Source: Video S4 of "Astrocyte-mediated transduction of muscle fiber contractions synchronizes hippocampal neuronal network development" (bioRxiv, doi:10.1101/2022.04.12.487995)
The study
The authors grow primary skeletal muscle cells from the hindlimbs of 4-week-old CD1 mice, let them differentiate into myotubes that contract spontaneously, collect the medium, and test what it does to primary mouse hippocampal cultures on microelectrode arrays. To ask whether contraction itself matters, some muscle cultures receive BTS (N-benzyl-p-toluene sulphonamide), a skeletal muscle myosin II inhibitor.

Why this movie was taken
It is part of the check on the BTS treatment. It shows a differentiated muscle culture in 10 µM BTS; a companion movie shows a culture without BTS. Cells are loaded with the calcium dye Cal-590-AM (excited at 574 nm, shown in grey; brighter when calcium rises). Single panel, no printed clock or labels. The methods give 12 frames per second, so 240 frames would be about 20 s if none were dropped; playback timing is not confirmed. Time since BTS was added is not stated. Scale bar 100 µm. Individual structures are not labelled.

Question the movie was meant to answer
What do calcium signals in the muscle culture look like over time in the presence of BTS?

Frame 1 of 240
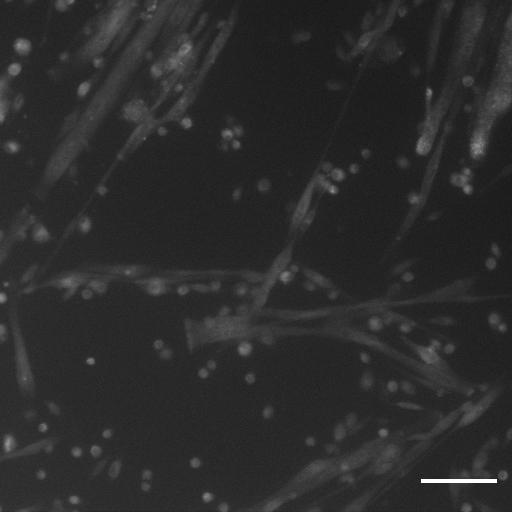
This is a culture of skeletal muscle cells in which myoblasts have fused into myotubes, the long, often branching cells that run for hundreds of micrometres and cross one another here. The rounder, separate cells among them are probably unfused mononucleated cells, some perhaps dying.

In a working myotube, a spontaneous depolarization is sensed by Cav1.1 channels, which open ryanodine receptors in the sarcoplasmic reticulum. Calcium floods the cytosol, binds troponin C and lets myosin pull on actin, and SERCA pumps then return the calcium to the store. BTS acts at the end of this chain: in other work it holds myosin II in weakly actin-bound states, suppressing force with little effect on calcium release. The movie therefore probes whether calcium signalling continues when the motor is inhibited. If it does, calcium transients should sweep through myotubes that hardly shorten.

At this moment most myotubes carry dim, fairly even Cal-590 signal along their length, consistent with cytosol near resting calcium. Many round cells and two blunt myotube ends are brighter, but Cal-590 is a single-wavelength dye, so greater thickness or dye loading could explain this as well as higher calcium. One frame cannot show whether any cell is firing or contracting.

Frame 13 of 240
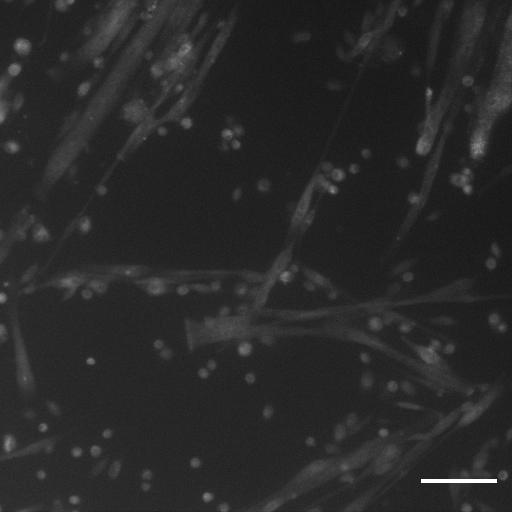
At least three small cells are already releasing calcium repeatedly while the myotubes around them stay quiet, over about one second if the stated frame rate holds. The clearest is a plump cell in the round-cell cluster, where the end of a myotube meets it: its Cal-590 signal jumps by about half and falls back every four frames, roughly three times a second. An oval cell beside the broad parallel myotubes flickers slightly faster, and a small cell cut by the field edge fires about as often as the first.

This pace, with a rise in one or two frames and an equally quick fall, probably reflects action potentials opening ryanodine receptors and SERCA refilling the store in differentiated but unfused muscle cells; their identity is a guess. Each signal stops at its own cell's border.

No myotube brightens as a whole or shortens, so their cytosol is probably at rest. That stillness is not yet evidence that BTS works, because without a calcium rise there is no signal for myosin to answer. The slight overall dimming is shared by the cell-free gaps, so it reports background rather than calcium.

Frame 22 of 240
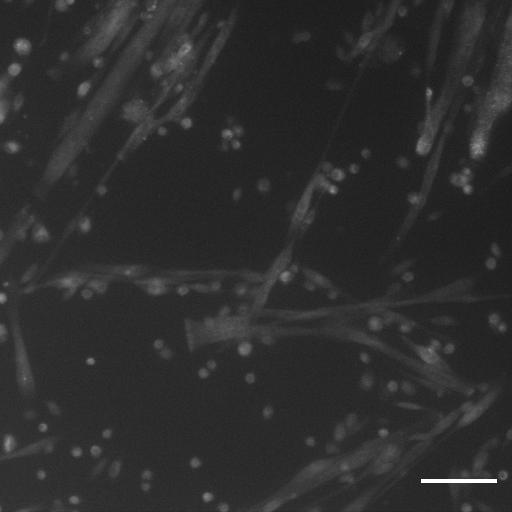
The small cells keep firing and the myotubes remain at rest. The plump cell at the round-cell cluster releases calcium three more times, most strongly about 0.2 seconds before the end, when its Cal-590 signal is well above its resting level. The oval cell beside the broad parallel myotubes and the small cell at the field edge also keep cycling, each out of step with the others. Separate timing suggests that each cell is driven by its own membrane or store rather than by a shared signal.

No myotube brightens relative to its neighbours, and the branched myotubes and the blunt-ended one at the centre keep their length and outline. The field is lighter in the last frame, but the cell-free areas lighten too, so this is background, not calcium release.

The active cells show that the dye reports fast calcium changes here and that release machinery works in 10 µM BTS, at least in them. Quiet myotubes are therefore probably not reaching threshold, although immature excitation–contraction coupling or poor health could also keep them silent.

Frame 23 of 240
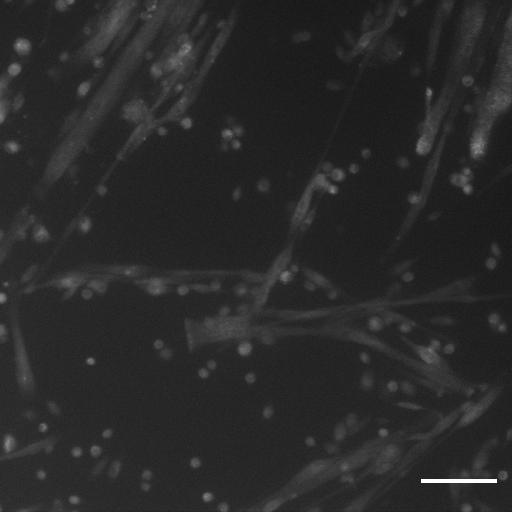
The plump cell at the round-cell cluster releases calcium within this single step, about 80 ms at the stated rate. Its Cal-590 signal rises by nearly half while the myotubes, the other round cells and the cell-free gaps all darken together. A rise against a falling background cannot come from illumination, so it is good evidence of release in that cell. The oval cell beside the broad parallel myotubes moves the other way, falling from a peak, so its pumps are probably clearing calcium as the first cell releases it.

The shared darkening itself undoes the lightening of the previous frame and includes the empty spaces, so it does not report calcium uptake.

Against their surroundings, the crossing myotubes and the blunt-ended one at the centre keep the same Cal-590 signal, length and attachments. The step is long enough to catch the fast upstroke of a twitch transient, as the cluster cell shows, and no myotube has one. The effect of BTS on myotube shortening remains untested.

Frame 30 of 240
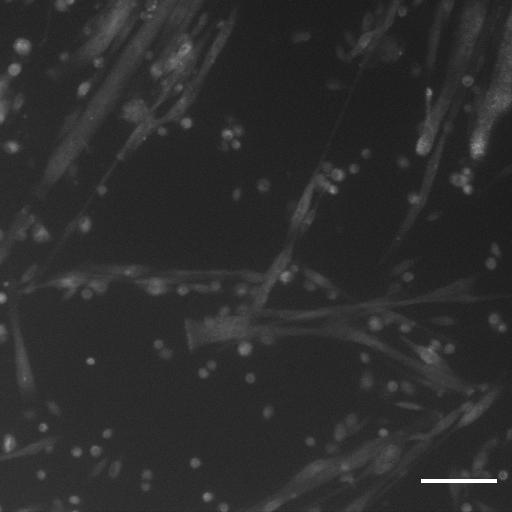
The plump cell at the round-cell cluster continues to cycle its calcium about every three frames, as do the oval cell beside the broad parallel myotubes and the small cell at the field edge, while the myotubes are still at rest after about two and a half seconds at the stated rate. Such regular release and clearance needs a store that SERCA can refill within roughly a quarter of a second, which fits working sarcoplasmic reticulum. The myotube touching the cluster cell does not brighten with it, so the two are probably not electrically coupled strongly enough to fire together.

No myotube shows a rise and decay of Cal-590 signal beyond the lightening shared with the cell-free gaps. The branched myotubes, the blunt-ended one at the centre and the thin process linking distant cells hold their positions, so nothing is visibly pulling on the network.

The two bright myotube ends keep their signal without spreading it along the myotube, so they are more likely thick or heavily loaded with dye than sites where a twitch is starting. The quiet myotubes still do not test BTS.

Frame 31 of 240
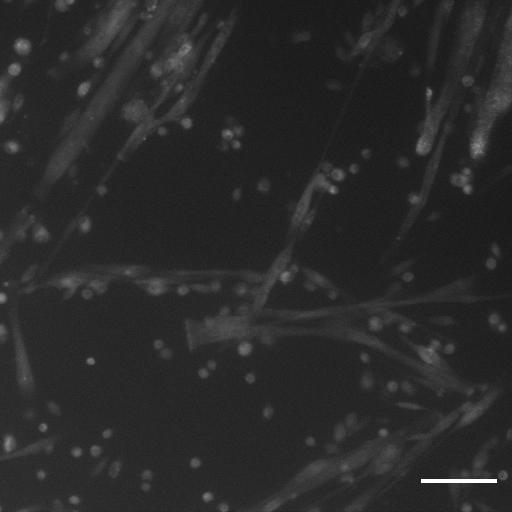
The small active cells are caught in different phases of their cycles across this step, about 80 ms at the stated rate. The plump cell at the round-cell cluster and the oval cell beside the broad parallel myotubes are gaining Cal-590 signal, while the small cell at the field edge is losing it. Opposite changes in one step show that these cells run independently. The gaps and all other cells darken slightly together, a shared background fluctuation and not SERCA clearing calcium.

Relative to their surroundings, both bright blunt ends and the slender myotube between them keep their signal. The thin process running to the round-cell cluster stays straight and in place, so firing in the neighbouring cluster cell does not visibly pull on it. Such a slender, attached strand would probably be displaced if a myotube at either end shortened appreciably.

With no calcium rise to activate their thin filaments, resting myotubes would look this still with or without BTS, so the stillness cannot be credited to myosin inhibition.

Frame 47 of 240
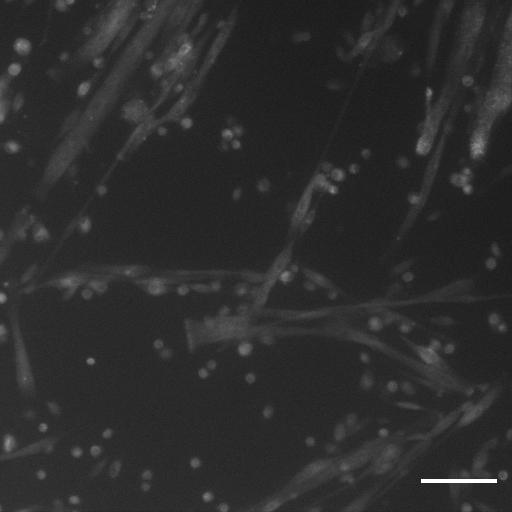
A new cell joins the activity: the round cell lying in the fork of the branched myotube, silent until now, fires once about two-thirds of the way through this interval. Its Cal-590 signal rises by about two-thirds within one frame, has lost half the gain a frame later and is back near rest in about a quarter of a second at the stated rate. That abrupt rise and quick decay resemble a twitch-type transient more than a slow IP3-driven wave, so this is probably an excitable, unfused muscle cell. Its round neighbours and the myotube branches beside it do not follow.

The plump cell at the round-cell cluster, the oval cell and the field-edge cell keep their rapid rhythms.

The myotubes remain at rest, now for nearly four seconds. The two bright blunt ends, the slender myotube beside them and the branched myotubes show no rise and none tugs on its neighbours. A dozen or more myotubes share this quiet, so it is not just one cell's pause between twitches. They are probably less excitable than the small cells, for reasons the movie does not show.

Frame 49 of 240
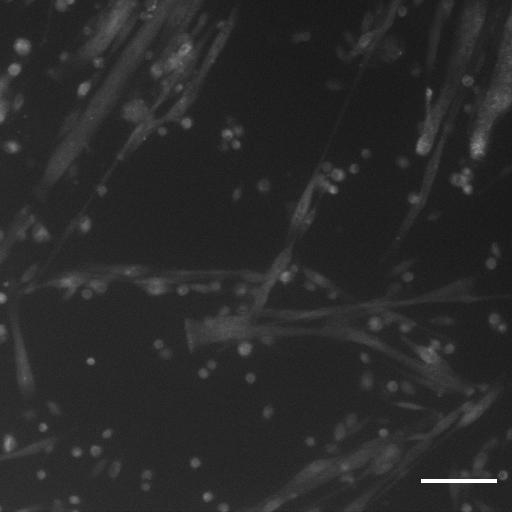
The plump cell at the round-cell cluster is clearing calcium across these two frame steps, about 170 ms at the stated rate. It starts near a peak and loses about a third of its Cal-590 signal, far more than the slight darkening shared by the cell-free gaps. The small cell at the field edge rises at the end of the same interval and the oval cell dips and recovers, so each is again in its own phase. The cell in the fork of the branched myotube stays at rest.

The slender myotube beside the bright blunt ends and the myotube running to the cluster keep their signal relative to the gaps, and none shortens or shifts.

One earlier expectation needs refining: in cultured rat myotubes, spikes spread at 150–200 cm/s (PMC5095645), so at this frame rate a twitch transient should light a whole myotube at once instead of visibly sweeping along it. A visible travelling wave would more likely be slower, store-driven release. Neither pattern appears in the myotubes, so the effect of BTS on their contraction remains untested.

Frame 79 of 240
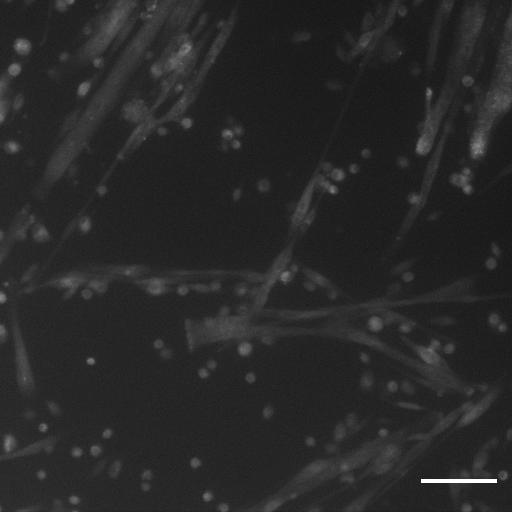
Two less regular cells fire during these 2.5 seconds, which bring the movie to about 6.5 seconds at the stated rate. A narrow, spindle-shaped cell lying along the flank of one bright-ended myotube flashes twice, about two seconds apart, each time rising within one or two frames and fading over about a quarter of a second. The round cell in the fork of the branched myotube fires near the end and has only partly recovered by the last frame. The spindle's signal follows its own tapered outline and leaves the broad myotube beneath it unchanged, so it is probably an unfused muscle cell or the tip of a thin myotube leaving the field.

The plump cell at the round-cell cluster, the oval cell and the field-edge cell keep cycling, the cluster cell now with slightly longer pauses.

The blunt-ended myotube at the centre, the two bright myotube ends and the slender myotube between them show no Cal-590 rise in any frame of the interval, and none shortens. Both single twitches and slower waves are therefore unlikely in them. With no calcium rise seen there, BTS's effect on their contraction remains untested.

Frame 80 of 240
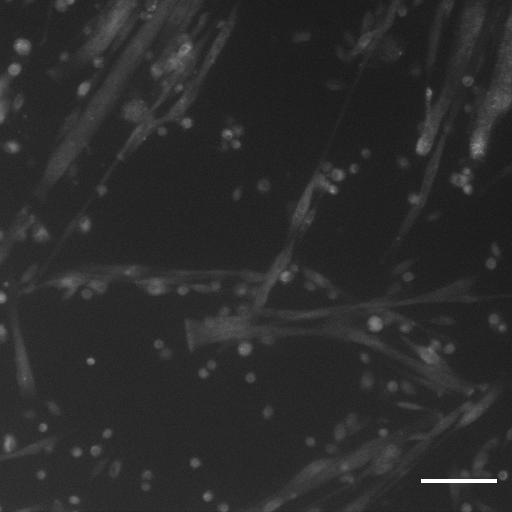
The round cell in the fork of the branched myotube releases calcium again within this step, about 80 ms at the stated rate. It had not finished clearing its previous transient, and its Cal-590 signal jumps by more than a third to the highest level it has reached. A second release only a quarter of a second after the first shows that its store was not emptied by the first event, and that its membrane or release channels recover quickly. The plump cell at the round-cell cluster starts a rise too, while the spindle on the bright-ended myotube's flank continues to decay.

The neighbouring round cells and both myotube branches beside the fork cell stay at their earlier level apart from a slight lightening shared with the gaps, so the release remains private to that cell.

The myotube that runs from the round-cell cluster to the blunt-ended one at the centre shows no rise, and its junctions with the crossing myotubes stay in place. Ryanodine receptors in the myotubes are probably still mostly closed, so whether BTS uncouples calcium from shortening there remains untested.

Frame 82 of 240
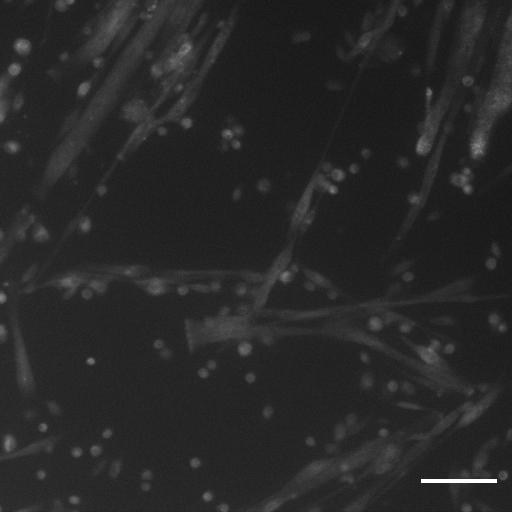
The round cell in the fork of the branched myotube is clearing the calcium it has just released. It starts at its peak, has lost about two-thirds of the rise by the middle frame and is close to rest at the end, within about 170 ms at the stated rate. The neighbours and cell-free gaps dim far less, and the cell stays in place.

Such fast clearance suits a differentiated but unfused muscle cell, with SERCA returning calcium to the store; the cell's identity is a guess. Bleaching or dye leakage would not act so fast on one cell and would not restore the resting level.

Over the same frames the plump cell at the round-cell cluster goes through its own peak and decline, one frame later than the fork cell, so the two are not synchronised. The myotubes remain at rest. A rounded cell that holds its position says little about shortening, so BTS's effect on contraction is still untested.

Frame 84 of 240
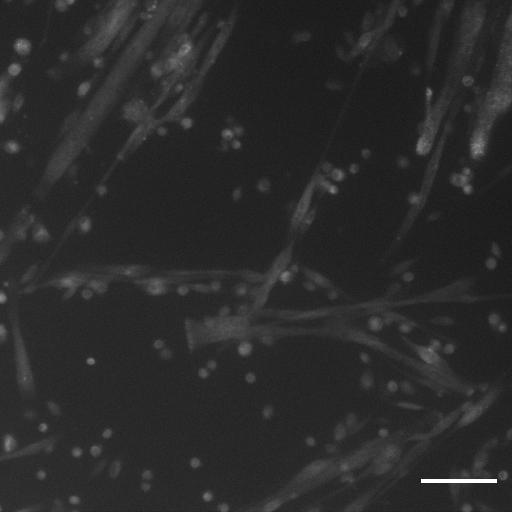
The round cell in the fork and the plump cell at the round-cell cluster are both back at rest across these two frame steps, about 170 ms at the stated rate. For the cluster cell this is the trough between two cycles, with ryanodine receptors probably closed and SERCA having refilled the store. The small cell at the field edge flashes in the middle frame, and the oval cell beside the broad parallel myotubes dips at the end of its cycle, so release continues elsewhere.

The fork cell's transients ended without drawing in adjacent round cells or the myotube beside it. This fits an event private to one cell, with no visible spread through gap junctions or a shared diffusible signal.

The myotubes stay at resting calcium. The two bright blunt ends and the slender myotube between them keep their Cal-590 signal relative to the cell-free gaps, and small features along the slender myotube hold their place, so it is not being shortened or stretched. The effect of BTS on myotube shortening is still untested.

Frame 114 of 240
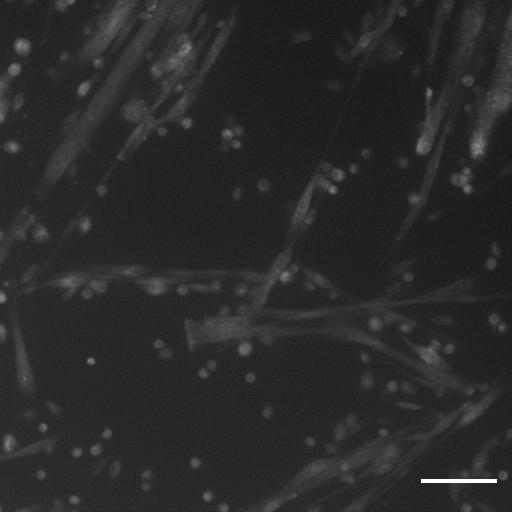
The activity of two small cells changes over these 2.5 seconds, about 9.5 seconds in all at the stated rate. The plump cell at the round-cell cluster fires at lengthening intervals, four more times about 0.4 seconds apart, and then falls silent for the last second. The fork cell does the opposite: it fires once in mid-interval and again about half a second later, returning to rest each time. The oval cell and the field-edge cell keep their rhythms. A slowing that ends in silence could reflect a membrane drifting away from threshold or a store that takes longer to refill; the movie does not separate these.

The myotubes stay quiet. The slender myotube beside the two bright blunt ends, the branched myotubes and the blunt-ended one at the centre show no rapid Cal-590 rise against the gaps in any frame, and none shortens.

The network stays straight and attached, with no slackening. That is compatible with BTS, which in other work inhibits fast skeletal myosin II far more than non-muscle myosin, but resting myotubes would look the same without it.

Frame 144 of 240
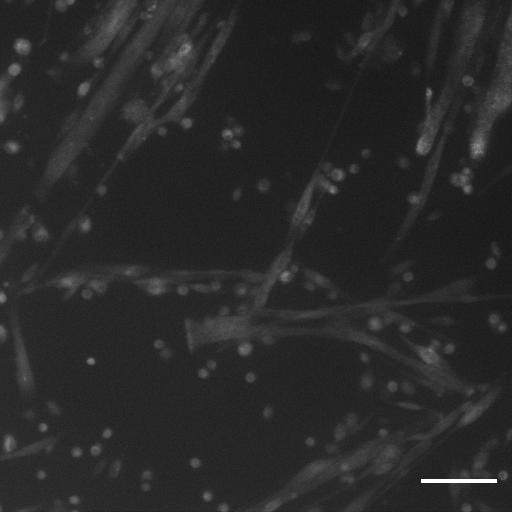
The fork cell and the plump cell at the round-cell cluster each fire only once in these 2.5 seconds, which bring the total to about 12 seconds at the stated rate. The cluster cell breaks a silence of about two seconds with one smaller release and goes quiet again; the fork cell fires within a frame of it and is at rest within about a quarter of a second. Elsewhere in the movie their firing is not aligned, so this near-coincidence is probably chance. The oval cell and the field-edge cell continue to cycle.

The slender myotube, the branched myotubes and the blunt-ended one at the centre show no rapid Cal-590 rise, and their ends and junctions stay in place.

One bright blunt end has held its signal throughout, while the other has gained about 6% since the start. Several myotube edges have sharpened and brightened as slowly, so a focus drift is likelier than a calcium rise. With BTS present, their steady shape cannot rule out high calcium, but thickness or dye loading remains the simpler explanation. Without a myotube transient there is still no direct test of whether BTS separates release from shortening.

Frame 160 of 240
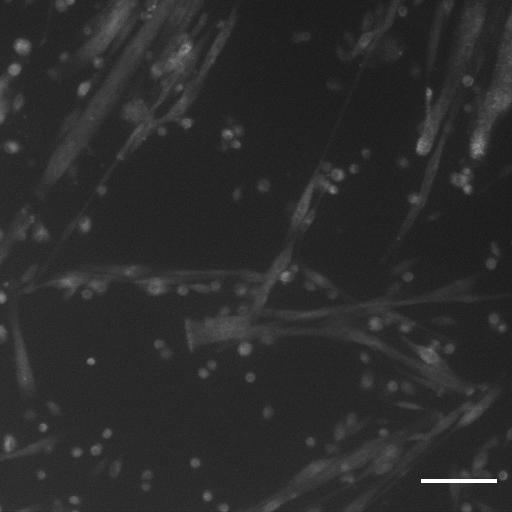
The fork cell and the plump cell at the round-cell cluster are both silent for this 1.3-second stretch, about 13 seconds in all at the stated rate, while the oval cell beside the broad parallel myotubes keeps flickering about every third frame and the small cell at the field edge fires several more times. Cells that were active can therefore stop while others in the same medium carry on, so the pauses probably come from each cell's own excitability and not from a change in the bath or the imaging.

The blunt-ended myotube at the centre, its two long branches and the myotube crossing above it show no Cal-590 rise and decay beyond the flicker shared with the cell-free gaps. A transient as strong as those in the small cells would have shown in any frame.

The blunt tip keeps its straight, bright edge, and neither the tip nor the branches retract, so adhesions probably still anchor the cell. Without calcium activation, that stillness cannot be credited to BTS inhibiting myosin.

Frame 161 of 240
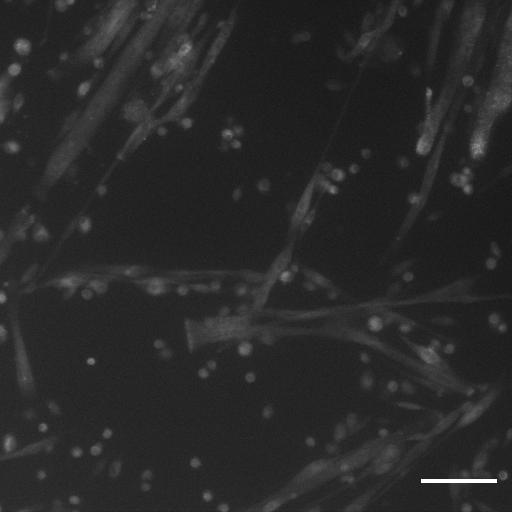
The round cell in the fork of the branched myotube fires again across this step, about 80 ms at the stated rate. Its Cal-590 signal rises by about 40% while the gaps and neighbours darken, so the change is not illumination. This ends a silence of nearly three seconds and is the fast upstroke expected when ryanodine receptors open together. The adjacent myotube branches do not brighten, so the rise is confined to that cell. The small cell at the field edge is meanwhile falling from a peak.

The myotubes stay at apparent resting calcium. The blunt-ended myotube, its long branches and the myotube joining it from the round-cell cluster darken slightly with the cell-free gaps, and their ends and junctions hold, so nothing indicates calcium release or shortening. The fork cell lies against these myotubes without triggering them, which suggests little electrical coupling between it and them. BTS's effect on myotube shortening remains untested.

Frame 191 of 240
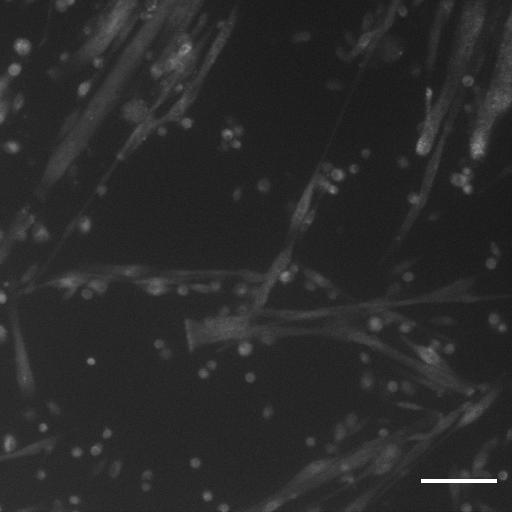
The round cell in the fork of the branched myotube has switched from occasional firing to a sustained rhythm. Over these 2.5 seconds, about 16 seconds in all at the stated rate, it fires eight times, roughly every four frames or three times a second. Its Cal-590 signal no longer quite returns to the old resting level between events, probably because calcium release outpaces clearance, or because the dye's own decay is too slow. A quick shift into regular firing suggests that its membrane has drifted past threshold, though store-driven cycling is possible. Its neighbours and the nearby myotube show no response.

The plump cell at the round-cell cluster, once the clearest rhythmic cell, is silent throughout, while the oval cell and the field-edge cell continue. Activity thus moves between individual cells, with no common pacemaker evident.

The slender myotube beside the two bright blunt ends and the long branches of the central myotube show no rise against the gaps, and their tips and junctions stay in place. Resting myotubes would look this still without BTS too, so its effect on shortening remains untested.

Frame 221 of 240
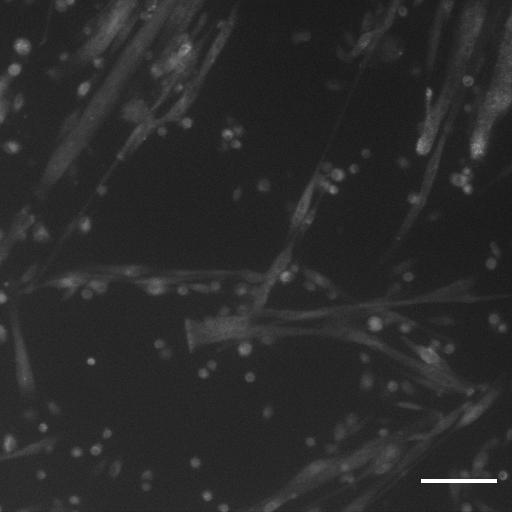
The round cell in the fork of the branched myotube keeps firing through this 2.5-second interval at the stated rate, about nine times, with spacings of two to six frames. Its Cal-590 peaks reach the highest levels so far, and several start before the previous one has cleared. Such rapid, irregularly spaced release, each rise within one or two frames, would suit repeated action potentials or fast store release with SERCA barely keeping up. It could be an unfused muscle cell, another excitable cell or a stressed one. Its round neighbours and the myotube beside it do not follow, and its outline stays in place.

The oval cell beside the broad parallel myotubes changes too: its flicker shrinks and its signal settles near the top of its former range. Calcium may no longer be fully cleared between releases, or the releases may have become too fast to resolve. The field-edge cell still cycles, and the plump cell at the round-cell cluster stays silent.

The myotubes show no comparable rise and do not shorten, so BTS's effect on their contraction remains untested.

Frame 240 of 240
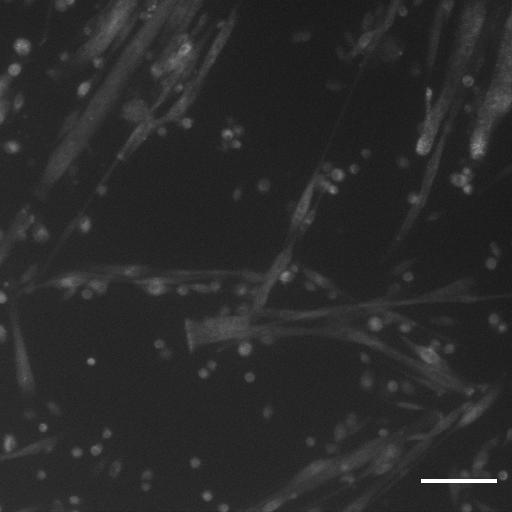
The fork cell's rhythm breaks as another cell takes up firing. The fork cell releases calcium three times in the first 0.7 seconds at the stated rate, rests for more than half a second, then fires once more just before the end. The spindle-shaped cell on the bright-ended myotube's flank, silent since its two earlier flashes, starts a run about a third of the way through the interval, with releases roughly every three to five frames and incomplete clearance between them. The oval cell rises to its highest signal yet and stays raised, perhaps because calcium is no longer cleared fully; the field-edge cell continues and the cluster cell stays silent.

The myotubes end the movie, at about 20 seconds, without a visible transient or shortening. BTS's known target, myosin, lies downstream of calcium release, so it does not readily explain their quiet. Low excitability, lost contractile feedback or an off-target effect could: in mouse diaphragm, 5 µM BTS left nerve-evoked muscle action potentials much smaller than expected (PMC5130989). The firing small cells show that calcium release itself still works in BTS. Without a myotube transient, the movie cannot show whether myotubes release calcium without shortening.

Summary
In a myotube, depolarization normally opens Cav1.1-coupled ryanodine receptors, calcium activates the thin filaments, myosin II shortens the sarcomeres and SERCA refills the store. In other work BTS blocks the myosin step, so calcium transients could continue without shortening. Over about 20 s here (240 frames at the stated rate), the large myotubes showed no rapid transient, wave or shortening. A slow brightening of several myotubes came with sharper edges and is probably focus drift.

At least five small cells did release calcium, each on its own. A plump cell at the round-cell cluster fired about three times a second until about 8.3 s (frame 100), once more at 10.4 s, then stopped. A round cell in the fork of the branched myotube fired occasionally from 3.4 s (frame 41) and, from 13.4 s (frame 161), mostly three or more times a second with pauses. An oval cell beside the broad myotubes flickered about every third frame, then settled high near the end. A cell cut by the field edge fired throughout. A spindle-shaped cell on a myotube's flank, which could be a thin myotube tip, flashed at frames 54 and 78 and ran repeatedly from frame 225. Isolated transients rose within one or two frames and faded in about a quarter of a second, probably excitation-driven release in unfused muscle cells.

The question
In BTS, the large myotubes look flat over about 20 s, while several small cells keep firing fast, local, unsynchronised calcium transients. The movie answers the question for this one field. Myotube regions followed through every frame show no event; a rise of roughly 10–15% of the myotube signal would have stood out. Frames 22 and 23 show the cluster cell firing against a darkening field, and frames 160 and 161 the fork cell. In the companion culture without BTS, one long myotube lights along its length at frames 98, 106 and 151, thinner ones fire every three to five frames, and another thick one stays silent. With one field each, the difference cannot be assigned to BTS. Calcium release clearly persists in BTS in some cells, but release without shortening in a myotube is not shown here.

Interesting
1. Small cells fire while neighbouring myotubes stay quiet, which may mean that unfused cells are more excitable than these myotubes. I am sure of the signals and unsure of the cells. Stain for desmin and nuclei after imaging, and block sodium channels, ryanodine receptors or IP3 receptors in turn.

2. The oval cell's outline keeps the same length at high and low calcium. That would fit BTS uncoupling release from contraction, but small firing cells in the companion culture without BTS also change shape little, so confidence is low. Measure sarcomere length and calcium together in the same firing cells before and after BTS.

3. Myotubes stay quiet although myosin lies downstream of release. BTS may reduce excitability: in mouse diaphragm 5 µM left nerve-evoked action potentials at 10–20 mV instead of 70–90 mV (PMC5130989). Lost contractile feedback or a rarely firing culture is equally possible. Image one field before, during and after BTS, add field stimulation to test whether release still works, and compare another myosin inhibitor.

